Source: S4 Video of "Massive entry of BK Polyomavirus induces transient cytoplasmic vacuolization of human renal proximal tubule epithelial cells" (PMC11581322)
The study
The authors infect primary human renal proximal tubule epithelial cells (RPTECs) in culture with purified BKPyV and ask whether the virus causes cytoplasmic vacuoles (translucent membrane-bound compartments), and what part, if any, these play in the virus replication cycle.

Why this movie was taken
It is one of a series of time-lapses of RPTECs given different virus doses or mock-infected. Here the dose is a multiplicity of infection (MOI) of 0.1, about one infectious unit per ten cells; the virus was left on for 2 hours and then replaced with fresh medium. Single panel: grey is widefield oblique contrast; green is CellTox Green, a DNA dye that cannot cross intact membranes and so stains only dead or damaged cells. 20x objective, 37°C. One image every 30 min, from 3 to 96.5 hours post-infection (hpi, printed top left). Scale bar 50 µm.

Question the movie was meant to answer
Do vacuoles and cell death appear in this culture, and if so when, in which cells, and how do the two relate in time and place?

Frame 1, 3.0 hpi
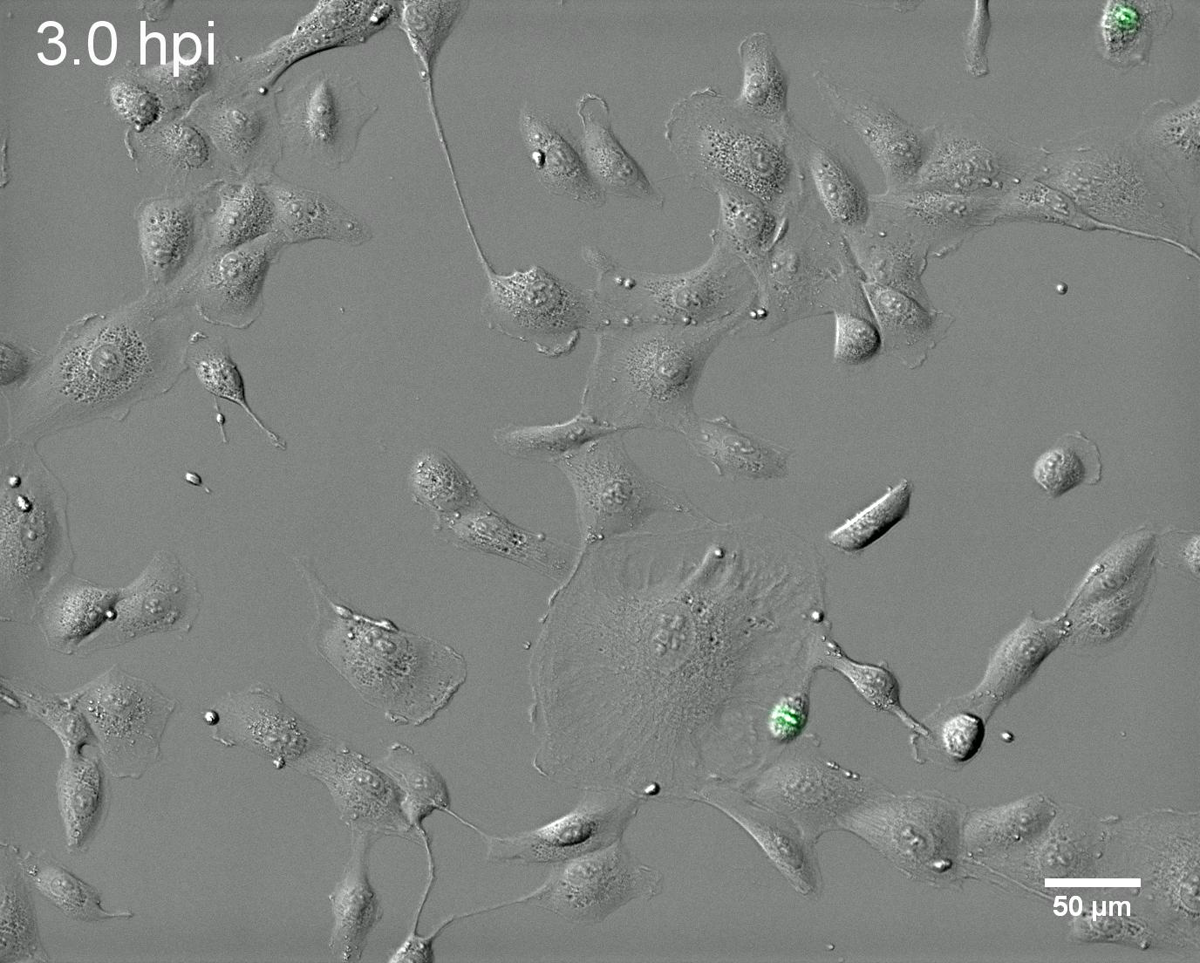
Proximal tubule epithelial cells reabsorb filtered proteins and solutes in the kidney, so they are strongly endocytic and rich in endosomes and lysosomes. BKPyV exploits this uptake: in other work its capsid protein VP1 binds gangliosides, and virions travel through endosomes to the ER before their DNA enters the nucleus. Large T antigen, genome replication and new capsids follow over roughly one to two days. At MOI 0.1, only about a tenth of cells should be infected at first, so the experiment can test whether vacuoles come with the incoming virus, late in replication, or after progeny spread, and whether vacuolated cells die.

At 3 hpi any virus taken up is probably still in transit, and the culture looks largely healthy. The cells are sparse, flattened and linked in loose clusters, with thin ruffled margins and clear nuclei and nucleoli; one is exceptionally spread. Many hold tiny perinuclear vesicles or granules, especially the large cell in the close-up. These are probably endolysosomes or lipid droplets, and cells of the mock-infected companion culture hold the same kind at this time, so virus is not needed to explain them; no large translucent vacuoles stand out. CellTox marks only two compact cells, too early for death from a completed replication cycle, so probably background loss from plating and handling.

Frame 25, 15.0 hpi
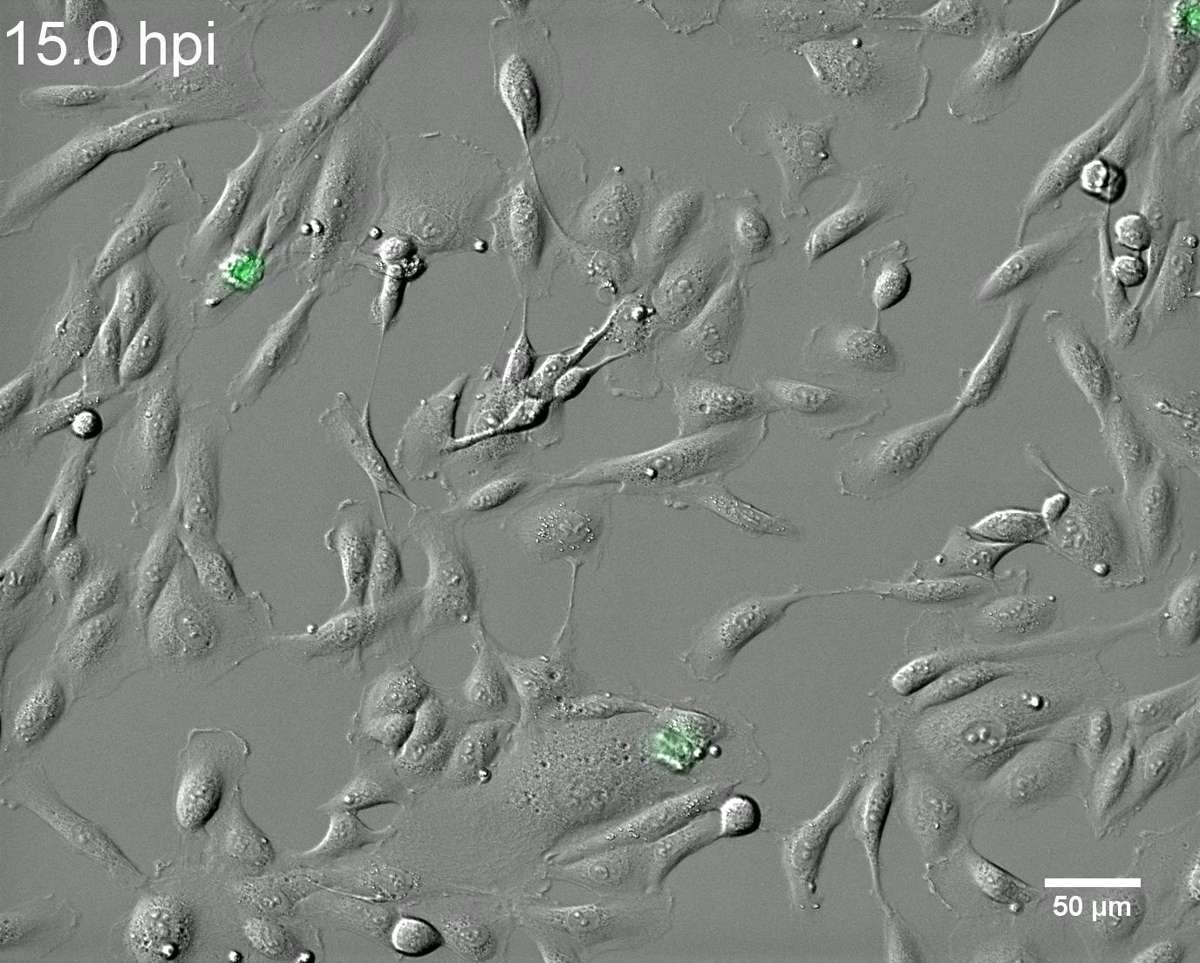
The culture is growing, with no sign yet of viral damage. Cells migrate fast enough to keep rearranging their neighbourhoods, with ruffled leading edges and long trailing tails, and the sparse clusters have become a much denser, still incomplete layer. Division contributes: CellTox-negative cells round up repeatedly, some as tight pairs that look like mitosis or fresh daughters. Migration into view probably adds more.

The fine perinuclear vesicles, conspicuous in many cells at 3 hpi, are now less obvious in most. That suggests a passing endolysosomal or handling response rather than the start of vacuolation, though spreading could also hide them. The giant cell keeps scattered small vesicles, but no large translucent vacuoles have formed.

One further CellTox-positive cell appeared by 5 hpi, and the visible count then stayed at three. The corpse on the giant cell remains attached and its DNA signal looks more spread out, probably from breakdown or partial engulfment. At this stage the few infected cells are probably in early gene expression, before most capsid production.

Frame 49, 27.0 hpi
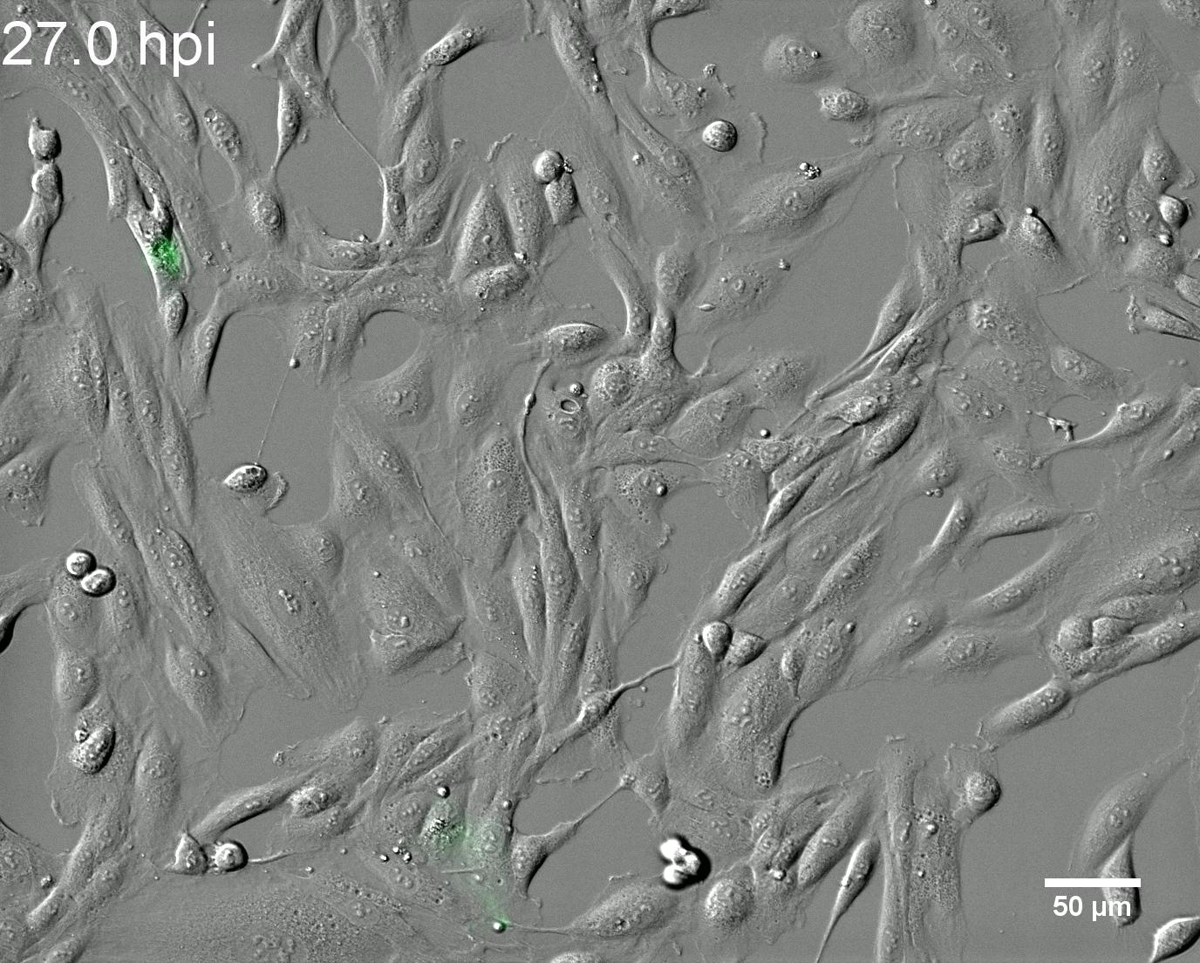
The epithelial cells have closed much of the open space, and virus-linked damage is still not visible. Cells pack side by side into aligned streams, while others stretch across the remaining gaps, whose smooth concave edges suggest actomyosin tension along the border cells. CellTox-negative rounded pairs keep appearing and fit continued mitosis, so growth and migration together still fill the layer.

No new CellTox-positive cell stands out. One of the three corpses has left the field. The one on the giant cell has smeared and dimmed as neighbours move past, probably through DNA degradation, dispersal or uptake by living cells. The compact one persists, carried along by its neighbours.

The giant cell kept its small vesicles to at least 23 hpi, and a few other spread cells are finely granular, but no cell is filled with large translucent vacuoles. In other work, RPTECs around 24 hpi are making large T antigen and starting genome replication, so infected cells are probably present but look normal. This argues against vacuolation caused directly by entry at this dose.

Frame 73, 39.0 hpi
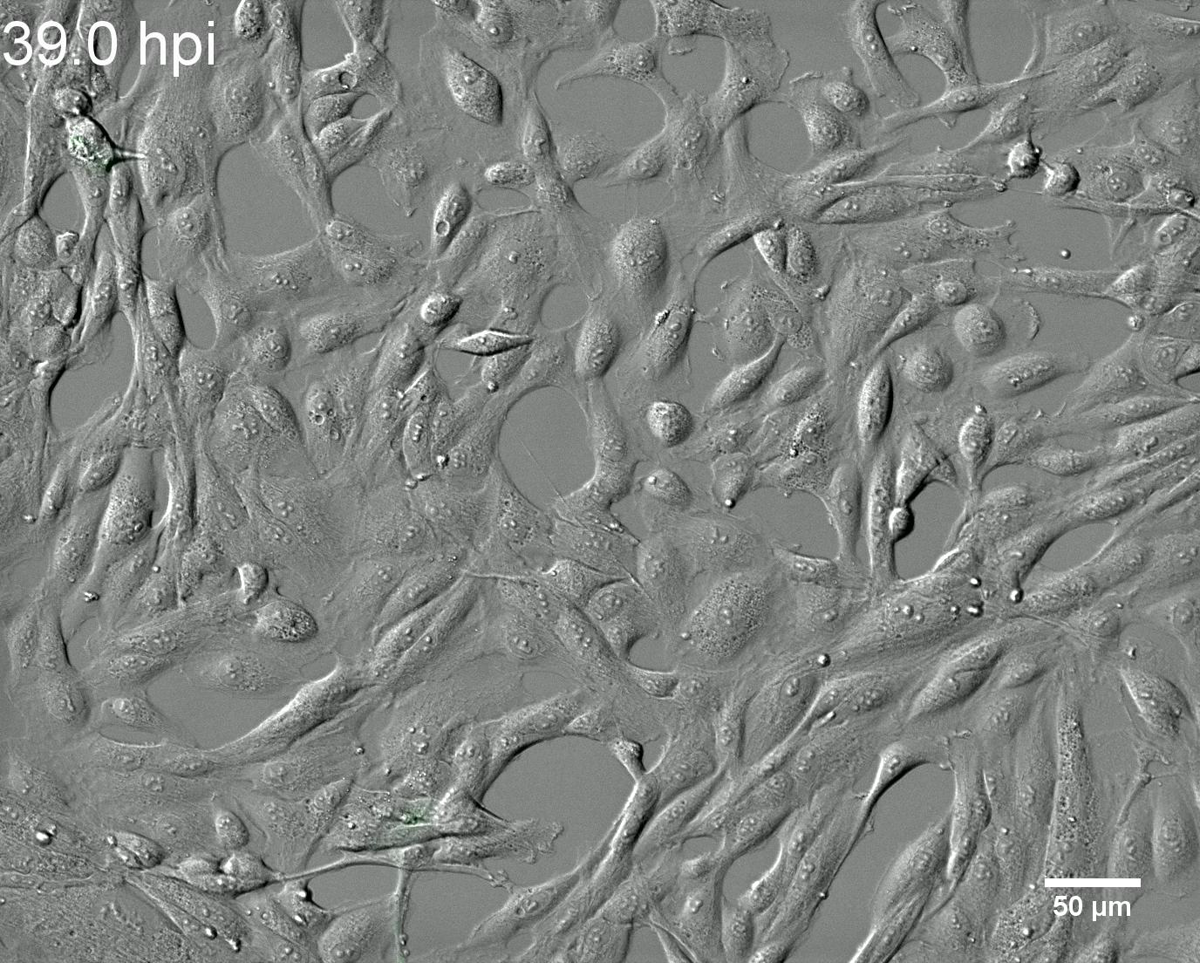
The epithelium keeps proliferating and rearranging as infected cells probably enter the late phase, still without obvious virus-linked damage. Cells pack more tightly, but gaps keep opening and closing as neighbours pull apart and crawl back together. CellTox-negative cells round up and pair repeatedly, which fits continuing division.

No new CellTox-positive cell is clear. The two remaining remnants dim to faint specks. One lies among cells that contract into a bright clump and then partly elongate again, so its DNA is probably being degraded or dispersed, perhaps inside living neighbours.

Several spread cells contain scattered small vesicles, but none is packed with large translucent vacuoles. One cell's conspicuous ring-like inclusion can be followed back to about 27 hpi, so it is isolated and not the start of a wave; it may be a large endosome or engulfed material. In other RPTEC work, late capsid proteins are typically present by about 36 to 48 hpi, so early replication alone does not visibly vacuolate cells here.

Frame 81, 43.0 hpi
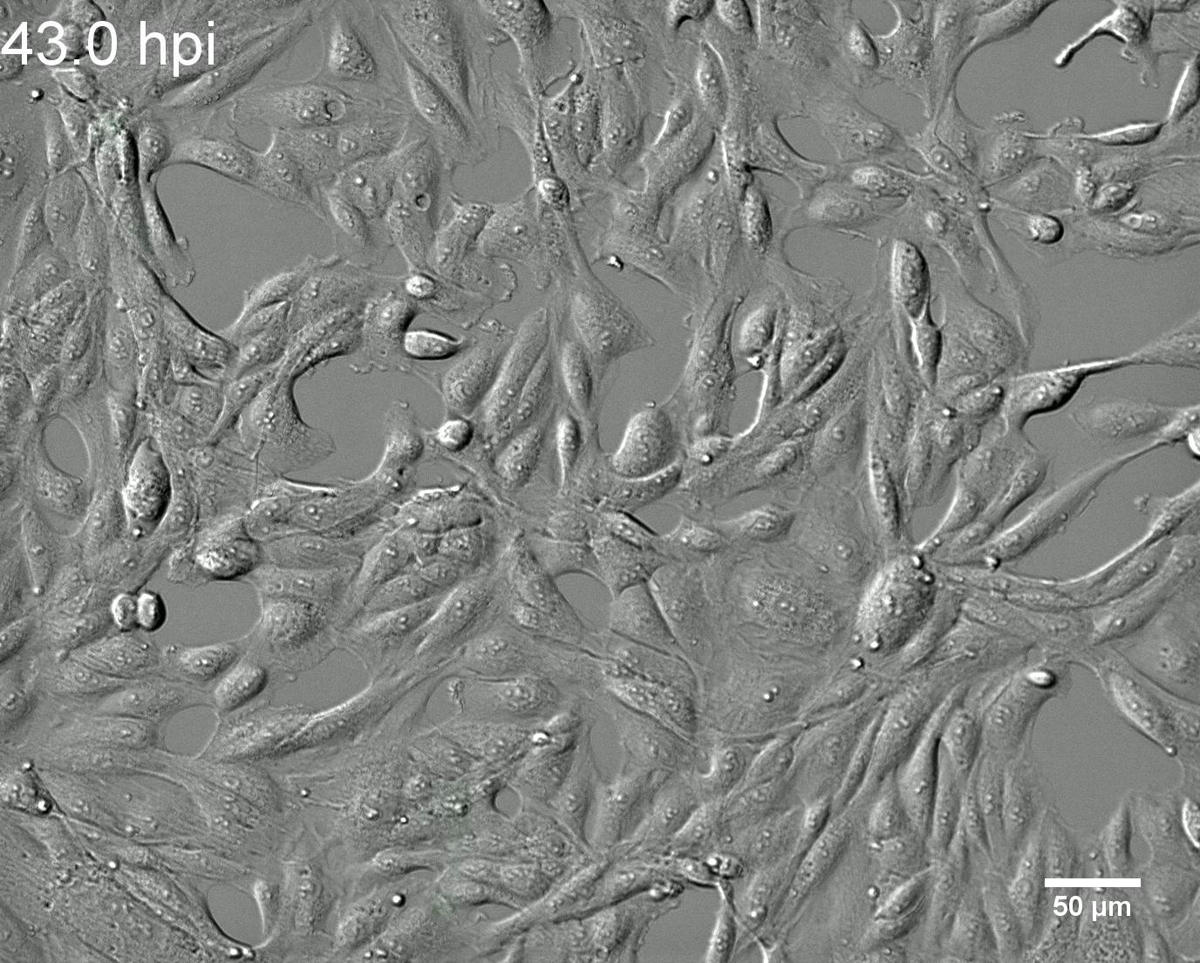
The epithelium is still dividing and remodelling, with no clear vacuolation or new death as infected cells probably reach the late phase. Neighbours pull apart and re-form contacts within hours, so gaps merge or reopen while cells elsewhere bunch together. Fresh CellTox-negative rounded pairs, including one beside a gap on the left, fit recent mitosis.

The most distinct change is a large, finely granular cell, or possibly a tight group, that thickens from about 40.5 hpi and draws into a dome by 42.5 hpi, with neighbours stretched out from it. It excludes CellTox, so its membrane is intact. The slow shortening suggests contractility overcoming adhesion; mitotic rounding is usually quicker. Early virus injury is possible, but similar clumps have relaxed before.

The ring-like inclusion persists without comparable ones spreading through neighbouring cells. The old CellTox remnants are almost gone, consistent with continued DNA loss. Any late viral replication under way has therefore not yet produced obvious vacuoles or membrane rupture.

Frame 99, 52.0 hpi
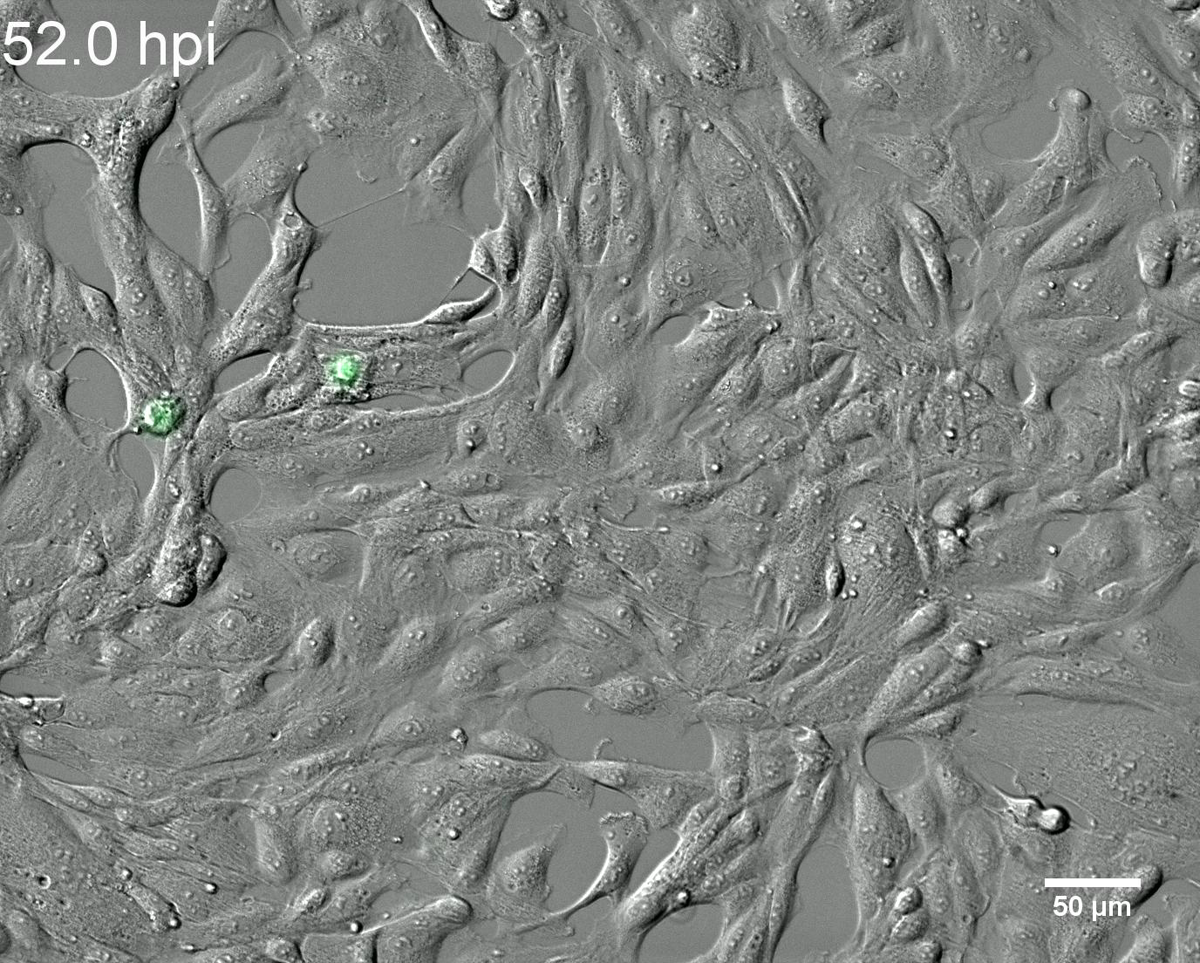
The culture has its first clear new deaths since the early hours, at 49.5–51 hpi, when a first round of late viral replication could begin to injure cells; in polarized RPTECs progeny release starts between 48 and 58 hpi (PMC10491296). One spread cell, membrane-intact at 49 hpi, has CellTox-labelled DNA by 49.5 hpi. The second had been thick since at least 43 hpi, too long for ordinary mitosis; it looks pitted until about 49 hpi, rounds up smoothly by 50, then shrinks and admits dye between 50.5 and 51 hpi.

Vacuolation begins slightly before these deaths. A thin migrating cell nearby carries a packed cluster of small translucent compartments by about 48 hpi, and similarly pitted cells lie beside the first corpse by 50. By 52 hpi fine vacuoles pepper several membrane-intact cells touching that corpse. The first vacuolated cell may have its own late infection, or may have taken up virus released out of view or before CellTox could enter. Most other cells look healthy.

The cell that domed at 43 hpi spreads by 47, briefly contracts at 48 and is flat again by 49.5 hpi without CellTox, supporting reversible contraction. Ring-like inclusions are now evident in two living cells, so they do not predict imminent death.

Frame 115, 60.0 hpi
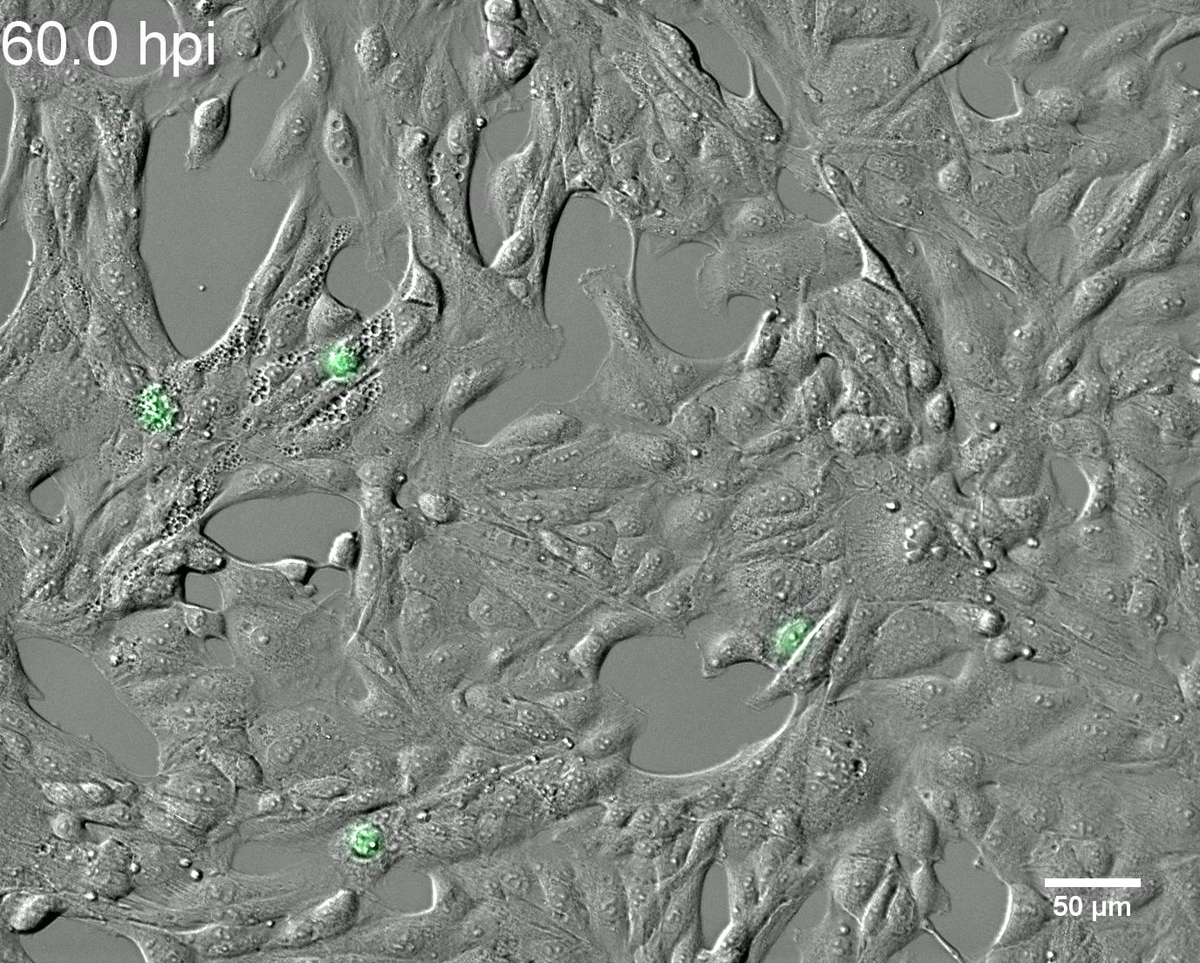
Living epithelial cells around the two corpses are now filling with vacuoles, the first clear wave in this culture. The fine vacuoles of 52 hpi become closely packed by 52.5–53.5 hpi, three to four hours after the first membrane rupture, then spread and coarsen until several neighbours are filled with translucent compartments by 57.5 hpi. These cells exclude CellTox and keep changing shape, so vacuolation is not a sign of imminent lysis.

The clustering suggests that lysed cells released a high local dose of progeny virus, and that neighbours' endosomes or lysosomes swelled after taking it up. In the companion MOI 200 culture, many cells are pitted or vacuolated within hours, so heavy uptake can do this; debris uptake or shared infection in sister cells remains possible.

A giant cell that enters from the right side does not fit neatly, because no visible corpse lies near it. It is only finely granular at 51 hpi, gathers a vacuole cluster at its free edge by 54, merges these into a few large ones by 57, and keeps only one or two by 58 hpi, all without CellTox. Vacuoles can therefore form, coalesce and largely disappear within hours, perhaps by emptying outward.

Two more cells become CellTox-positive between 59 and 59.5 hpi. Their surroundings are not yet heavily vacuolated, making them a test of this sequence.

